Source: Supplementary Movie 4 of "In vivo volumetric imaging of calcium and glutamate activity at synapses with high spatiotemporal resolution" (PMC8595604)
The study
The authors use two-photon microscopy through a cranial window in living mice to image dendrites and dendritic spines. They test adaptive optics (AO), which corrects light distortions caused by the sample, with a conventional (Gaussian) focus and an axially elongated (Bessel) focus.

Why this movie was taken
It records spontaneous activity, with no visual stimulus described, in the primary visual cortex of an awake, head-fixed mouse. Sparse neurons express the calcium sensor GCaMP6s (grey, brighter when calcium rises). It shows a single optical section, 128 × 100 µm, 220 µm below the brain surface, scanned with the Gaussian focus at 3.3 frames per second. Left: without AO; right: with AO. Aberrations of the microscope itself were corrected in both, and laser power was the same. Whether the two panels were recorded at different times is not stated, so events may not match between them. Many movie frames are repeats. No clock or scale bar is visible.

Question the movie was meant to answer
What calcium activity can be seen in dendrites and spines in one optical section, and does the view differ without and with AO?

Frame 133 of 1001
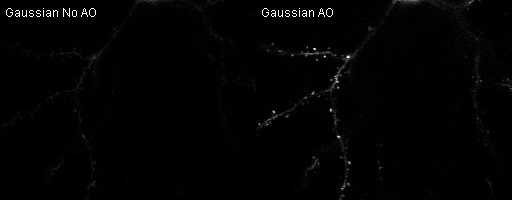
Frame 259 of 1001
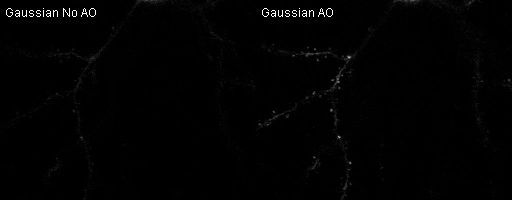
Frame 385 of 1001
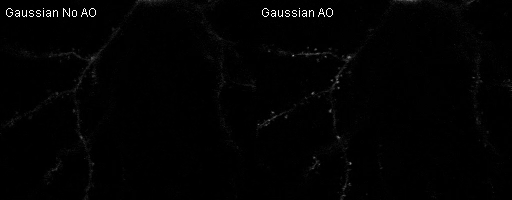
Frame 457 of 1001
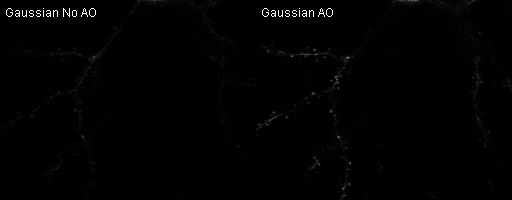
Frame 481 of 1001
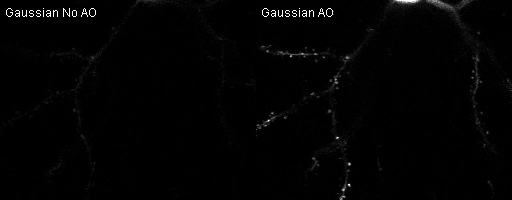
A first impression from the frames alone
Each branch-wide event carries a different set of extra-bright spines. Seen: different spines outshine their shafts in different surges. At 143 it is the inner of two neighbouring spines on the side branch's outer flank. At 200 it is the spine just below the fork, the one on the outward daughter just past the fork, and the one nearest the fork on the parent dendrite. At 757 it is the spine nearest the fork, the inner side-branch spine and the outer part of the outward daughter. At 874 it is again the spines just past and just below the fork. At 922 it is the outer side-branch spine and the spine nearest the fork. At 979 it is the outer side-branch spine and one on the opposite flank. Known: in cortical pyramidal neurons, back-propagating spikes open voltage-gated channels widely and boost NMDA receptor-dependent entry at spines that have just received glutamate. Inference: spikes alone should give a fairly repeatable spine-to-shaft pattern, so what changes between events may mark the synapses active around each burst. The notes treat the bright spines case by case and do not compare the sets across events.

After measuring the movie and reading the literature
Single spines flare in surges and in quiet
In one nerve cell of an awake mouse's visual cortex, different spines outshine their dendrite in 11 of 20 calcium surges, but the same spines often also flare between surges, so the surges do not by themselves pick the bright spines.

A spine reports calcium admitted everywhere when the cell fires and calcium admitted only when its own synapse is active. The first reader saw different spines outshine the dendrite in different surges and suggested each surge carries the imprint of synapses active around it.

The observation partly holds, in one neuron and one recording. For 21 spines and 20 surges, the pattern of spines brighter than the shaft predicts is stable from one 0.3 s frame to the next (median correlation 0.77) and unrelated between surges over 15 s apart (-0.01). Two surges do not reproduce. Upward departures outnumber downward ones 132 to 2, and bare shaft treated as false spines shows far fewer. Neighbouring side-branch spines about 4 um apart trade places: the inner leads at 133-143, the outer at 923. Most named spines check out; those at 874 and the second at 979 do not.

"Each" is wrong: 11 of 20 surges have a clearly hot spine and 9 have none, among them 463, 679, 869 and 981, which are four of the five strongest.

Nor do surges alone create the sets. Thirteen of 29 flare episodes never touch an active shaft frame; the outer side-branch spine flares at 173 and 221, others at 337, 631 and 719. Of 16 hot spine-surge pairs, from eight spines, 14 are also hot in quiet frames within 7.5 s, 11 of them beforehand, against about 3 expected if spine identity did not matter. A stricter definition of quiet gives 10 of 16.

But the flares are not shown to be independent of surges. Episodes touch active frames 16 times against 10.6 expected (p 0.013) and start there 10 times against 6.0 (p 0.04). Extra signal is larger in active frames in 7 of 8 spines, a comparison biased by the threshold. Counting pairs at surge peaks shows no excess (16 against 12.6, p 0.20), but that test would miss a moderate one. No build-up precedes onsets.

The best account is single-spine transients, probably synaptic, superimposed on a shared, probably spike-driven rise, with modest coincidence. Whether coincidence reflects boosting, or inputs that are active with the cell, is untested: there is no glutamate, voltage or drug record.

The no-AO half repeats the pattern weakly; the Bessel movie cannot test it. Supplementary Figs 10g and 11o already plot four spines with mostly separate transients, without a shaft comparison. Kerlin et al. describe spines with and without residuals after spike removal in motor cortex. This is a small new case of a familiar phenomenon.

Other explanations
Spike-linked boost of NMDA entry at active synapses, adding materially to the sets (reader's inference), about 22%. For: the coincidence excess and 7 of 8 spines larger in active frames; extra >1 dF/F0 in 7.5% of active vs 2.1% of quiet spine-frames. Against: negative residuals <-1 also rise (1.7% vs 0); four largest surges with no hot set; hot pairs 16 vs 12.6 expected, p 0.20, but this test has only 55% power for 6 extra pairs and 89% for 10; no pre-onset build-up (p 0.41); frame-level coincidence 28% vs 21%, p 0.06. Inputs that are co-active with, or help drive, the surges would give the same coincidence without boosting.
Movement in depth or plane, about 5%. For: many 1-3 px shifts, shaft control within-event correlation 0.27. Against: spines about 4 um apart swap (s51 0.8x, s59 3.0x at 105; 3.8x, 0.96x at 923), up-down asymmetry 132 to 2, shaft control 0.4% vs 3.5%.
Clipping, compression, shot noise, about 3%: pixels clip in some large-surge frames; noise alone cannot give within-event 0.77.
Slow spine calcium handling or store release behind long s59 and d93 epochs: untested, not exclusive.

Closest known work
PMC6821494 (Kerlin 2019, opened), nearest: awake mouse motor cortex, spines and dendrites. Same: most calcium coincides with global events; spike component removed; some spines keep substantial residuals, others almost none; single-spine events; trial-to-trial residual correlations; states that low independence does not preclude local modulation during global events. Differs: motor task; no surge-by-surge list of hot spines. It warns that nearby-shaft subtraction biases correlations between nearby spines; I draw no clustering conclusion. Left as new: only the surge-by-surge comparison in one V1 neuron at rest.
PMC6946708 (ketamine, opened): spontaneous spine events in awake mouse frontal cortex after shaft regression; same method, different question.
PMC9803349, PMC11239177, PMC11021036: seen in searches, not opened. PMC3777791 (recalled as the GCaMP6 paper): not available.

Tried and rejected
My first report said hot spines ignore surges; the episode tests speak against that, so it is withdrawn. First spine-shaft fit (cubic, asymmetric weights) could absorb large surges; replaced. Leave-out pattern at 463 is strong (spread 0.31, correlation 0.94) but the fit is extrapolated and pixels clip, so not counted as synaptic; it remains an exception to smaller spread at large surges. Surges 885 and 981 do not reproduce between frames (0.22, 0.16). Pre-onset build-up: none (p 0.41). Bessel replicate: unusable. First registration call failed on an argument. Junction bright spot and one spine without usable shaft left out. d85 is dim and noisy (SD 0.36) and enters no conclusion. Movie 2 viewed, not measured.

